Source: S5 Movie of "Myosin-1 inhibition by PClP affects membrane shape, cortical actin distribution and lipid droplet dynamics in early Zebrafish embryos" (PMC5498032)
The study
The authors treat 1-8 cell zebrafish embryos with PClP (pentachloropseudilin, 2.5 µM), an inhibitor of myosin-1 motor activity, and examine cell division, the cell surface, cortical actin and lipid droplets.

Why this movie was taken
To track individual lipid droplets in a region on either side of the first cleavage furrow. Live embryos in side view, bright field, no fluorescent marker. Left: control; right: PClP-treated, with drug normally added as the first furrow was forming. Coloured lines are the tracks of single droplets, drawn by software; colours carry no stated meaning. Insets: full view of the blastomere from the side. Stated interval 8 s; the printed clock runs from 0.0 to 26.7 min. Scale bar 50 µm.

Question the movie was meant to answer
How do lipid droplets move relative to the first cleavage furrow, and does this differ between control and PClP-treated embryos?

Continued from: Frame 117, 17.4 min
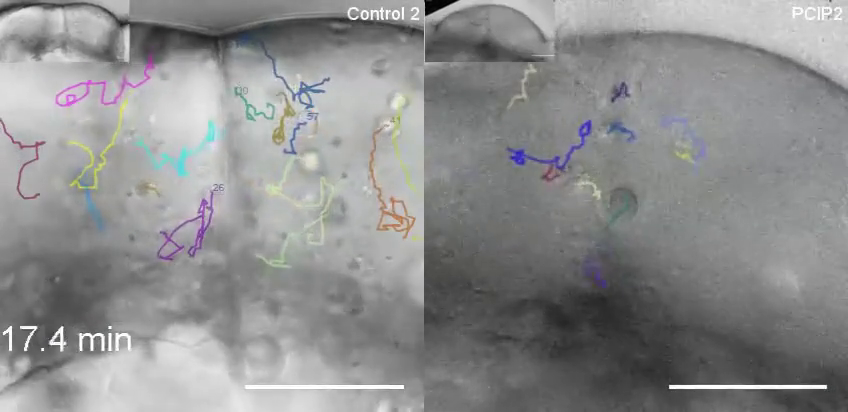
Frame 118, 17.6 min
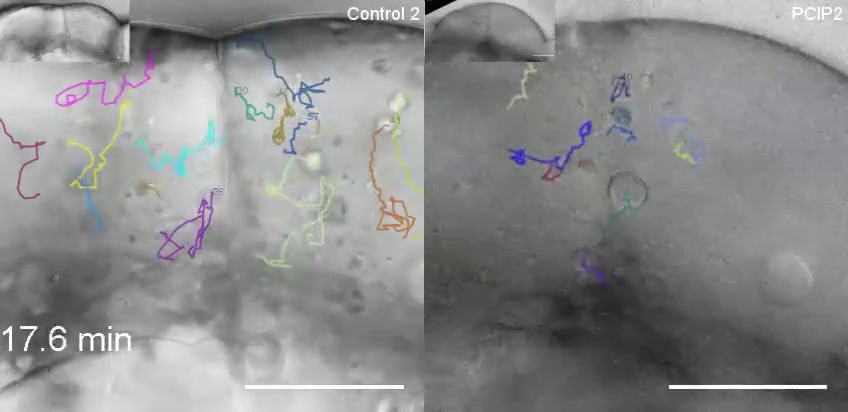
The treated blastodisc is lifted as a whole, with no sign of renewed droplet transport toward the former furrow. Within about 8–16 s, its crown and sloping shoulder rise roughly 4 µm, and the large deep droplet, a shallower droplet on the outer side and a deep tracked one climb about 3–4 µm with them. Because surface and droplets at different depths move together, an embryo shift or tilt is much more likely than motors, and active doming is hard to separate from it. The large droplet becomes a pale disc with a thin rim and looks slightly wider, while a dark droplet and a large pale one appear elsewhere. All this fits refocusing, not growth, fusion or new droplets. The dome still shows no boundary, consistent with a failed furrow.

In the control, the daughters keep their boundary and notch, and droplets including 26 stay within about 1 µm. The outward creep of the bright droplet below 57 is not clearly measurable over this short interval, so slow flow and stop-and-go transport both remain possible.

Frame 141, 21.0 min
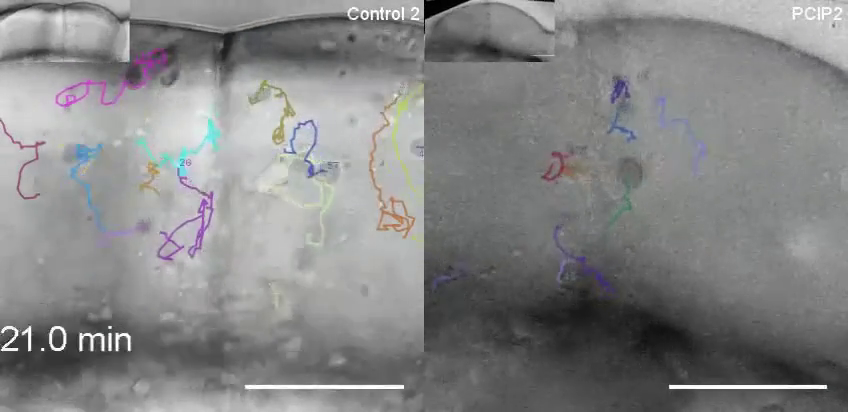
The control blastodisc reverses its rise. The notch reaches its deepest at about 18.2 min and then shallows by about 3 µm, while the yolk border, which had climbed until 17.6 min, sinks about 18 µm in roughly 2.4 min and leaves view with the deep cytoplasm above it. The daughters are probably relaxing and spreading after a rounded, furrowing phase. Droplets become mobile again at the same time, their local jostling nearly doubling to about 1.6 µm per half minute, in opposing directions. Droplet 26 leaves the boundary, rising and moving outward about 10 µm each, mostly from 18.8 to 19.8 min. A deeper neighbour in the same daughter travels about 12–14 µm the other way, toward the furrow, at roughly 0.1 µm/s. Across the furrow, a shallow droplet moves inward by about 8 µm while 57 drops about 16 µm yolkward, although a linking error is possible. Droplet 26 was therefore held only temporarily, and flows caused by the relaxing cytoplasm, or motors pulling both ways, fit better than one pull toward the furrow.

The treated embryo keeps its unfurrowed dome. Its deeper droplets rise about 6–9 µm, but the crown rises only about 1 µm and the shallowest droplet stays put. This depth-dependent rise suggests internal flow toward the surface, although tilt could contribute.

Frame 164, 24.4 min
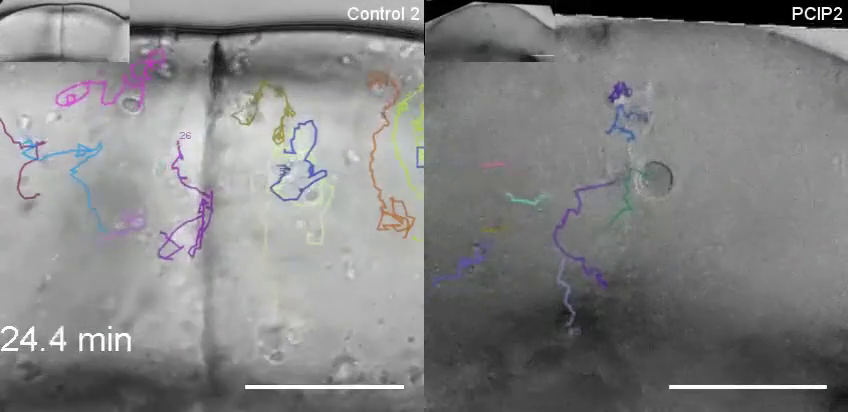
The control daughters are now separated by a much clearer boundary, followed from the surface to the yolk border, about 115 µm deep. It reaches that border by about 22.2 min and then persists while the notch nearly flattens, from about 3 to under 1 µm, and the dark yolk-side zone sinks about 10 µm further. This fits a completed septum with daughters pressing or adhering together; in zebrafish the first furrow is known to mature into an adhesive septum (PMC2686166). Refocusing may still have revealed membrane already there. Droplets keep circulating: 57 sinks, turns about 12–16 µm inward, then climbs back. One in the other daughter runs about 18 µm outward, whereas 26 rises about 8 µm without rejoining the boundary. The deep droplet that had approached stalls. Looping, opposed paths favour local circulation or two-way motor transport.

The treated blastodisc shows no furrow. One deep droplet rises about 14 µm while its neighbour sinks about 17 µm, so internal movement persists and is not only upward. The large droplet shifts about 9 µm sideways, mostly after 23.2 min, and begins to loosen the column beneath the crown; the rising track's late jump onto it is probably mislinking. The panel's rotated edges suggest tilt correction, so shared drift is unreliable.

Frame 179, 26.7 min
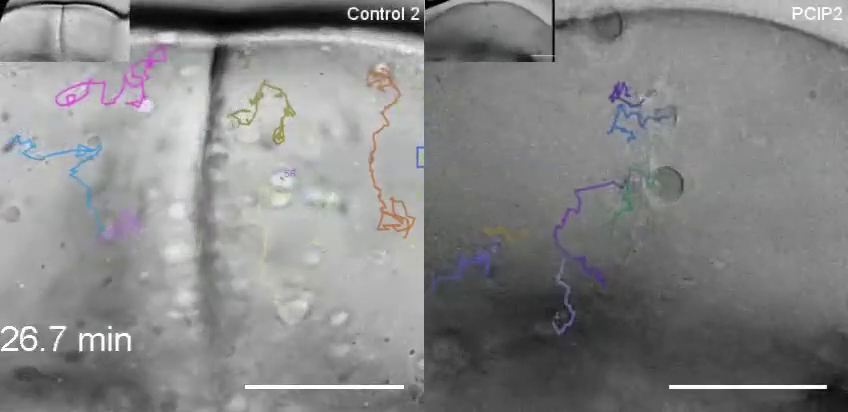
The control daughters keep their full-depth boundary, now flanked on both sides by rows of droplets from just below the surface to near the yolk. These droplets sharpen almost in place between about 25 and 26 min, so refocusing probably reveals them rather than a sudden arrival. Their alignment fits retention near the furrow or its microtubules, although individual paths stay mixed: a shallow droplet moves about 3–4 µm inward, while 54 moves about 5 µm outward. The boundary bows by 3–4 µm, perhaps from unequal pressure between the daughters or a tilted focal plane. The loss of tracks 26 and 57 need not mean those droplets are gone.

The treated embryo remains one furrowless dome, best explained by regression. A shallow droplet moves about 9 µm sideways and the large one only 3–4 µm the same way, while a deep droplet turns the opposite way, so uneven internal flow probably continues. Its droplets had gathered in a loose column beneath the crown near the former furrow plane, and part of that column remains, but there is no boundary for them to line and the upper ones are now spreading sideways. Gathering near the division plane therefore did not require a lasting furrow, whereas close double rows appear only beside one. With one embryo per condition, this fits myosin-1 supporting furrow completion, but failed cleavage alone could account for the different droplet arrangement.

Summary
In early zebrafish embryos, actomyosin and membrane addition are known to split the blastodisc while the daughters stay joined to the yolk. Lipid droplets share this cytoplasm and can be moved by motors, flow or a moving cortex. The control was already furrowing at 0.0 min and kept its boundary throughout. Its notch deepened and rebounded briefly near 7 min, nearly flattened as the blastodisc rounded up until about 15 min, deepened again until about 18.2 min, then flattened as the yolk border sank back. Droplets moved in stop-and-go, often opposing paths until about 8 min, were quiet from about 11 to 17.6 min apart from shared lift, and became mobile again afterwards. By about 22 min the boundary could be followed to the yolk border, and by 26.7 min droplets lined both sides, although refocusing helped reveal both.

The PClP-treated embryo also started a furrow, which deepened slightly by 4.0 min, flattened by 7.4 min and was a single dome by 11.0 min. It rounded up together with the control but, unlike it, did not furrow again around 15–18 min, so regression is the most likely reading. Its droplets first rose with the surface, gathered between about 4 and 11 min into a loose column near the former furrow plane, then moved unevenly. Repeated shifts and refocusing add passive movement.

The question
The movie answers the question partly. Control droplets did not stream steadily to the furrow: at 4.0 min some approached while others moved away, and droplet 26 reached the boundary, stayed nearby, then left by 21.0 min. At 26.7 min droplets flanked the full-depth boundary on both sides. Treated droplets could still move, and some converged on the furrow plane (7.4 and 11.0 min) and stayed there in a column, but the dome seen from 11.0 to 26.7 min had no visible furrow for them to line. The embryos therefore differ most clearly in furrow persistence and in whether droplets end as rows beside a boundary or as a loose central column. Differences in transport speed remain uncertain because of drift, focus changes, broken tracks, loss of the furrow and one embryo per condition.

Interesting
1. Control droplets fell quiet just as the blastodisc rounded and the furrow deepened again, and woke as the yolk border sank. Zebrafish droplets are known to alternate active and inactive states weakly tied to cleavage (PMC4650301), and the first furrow ingresses mostly in the next M-phase, when the cytoplasm softens (PMC12916326). The timing is clear, the link to the cell cycle is a guess. Labelled chromatin and microtubules would test it.

2. Droplet 26 ran to the control boundary, moved up and down beside it, partly with the notch, then left. Reversible capture, furrow deformation or two-way transport along microtubules could explain this. I am fairly sure of the path, unsure of the cause. Imaging droplets with labelled microtubules and membrane, with acute dynein or kinesin inhibition, would test it.

3. Treated droplets converged on the former furrow plane as the indentation disappeared, with 31 travelling about 30 µm. Cortical relaxation or rounding may have driven cytoplasm inward. Regional flow is moderately likely, this link speculative. Inert tracer beads with labelled actin and myosin-2 would separate flow from transport; myosin-1 knockdown and rescue would test drug specificity. Embryos with cleavage blocked another way would show whether an intact furrow is enough to turn such a column into rows.

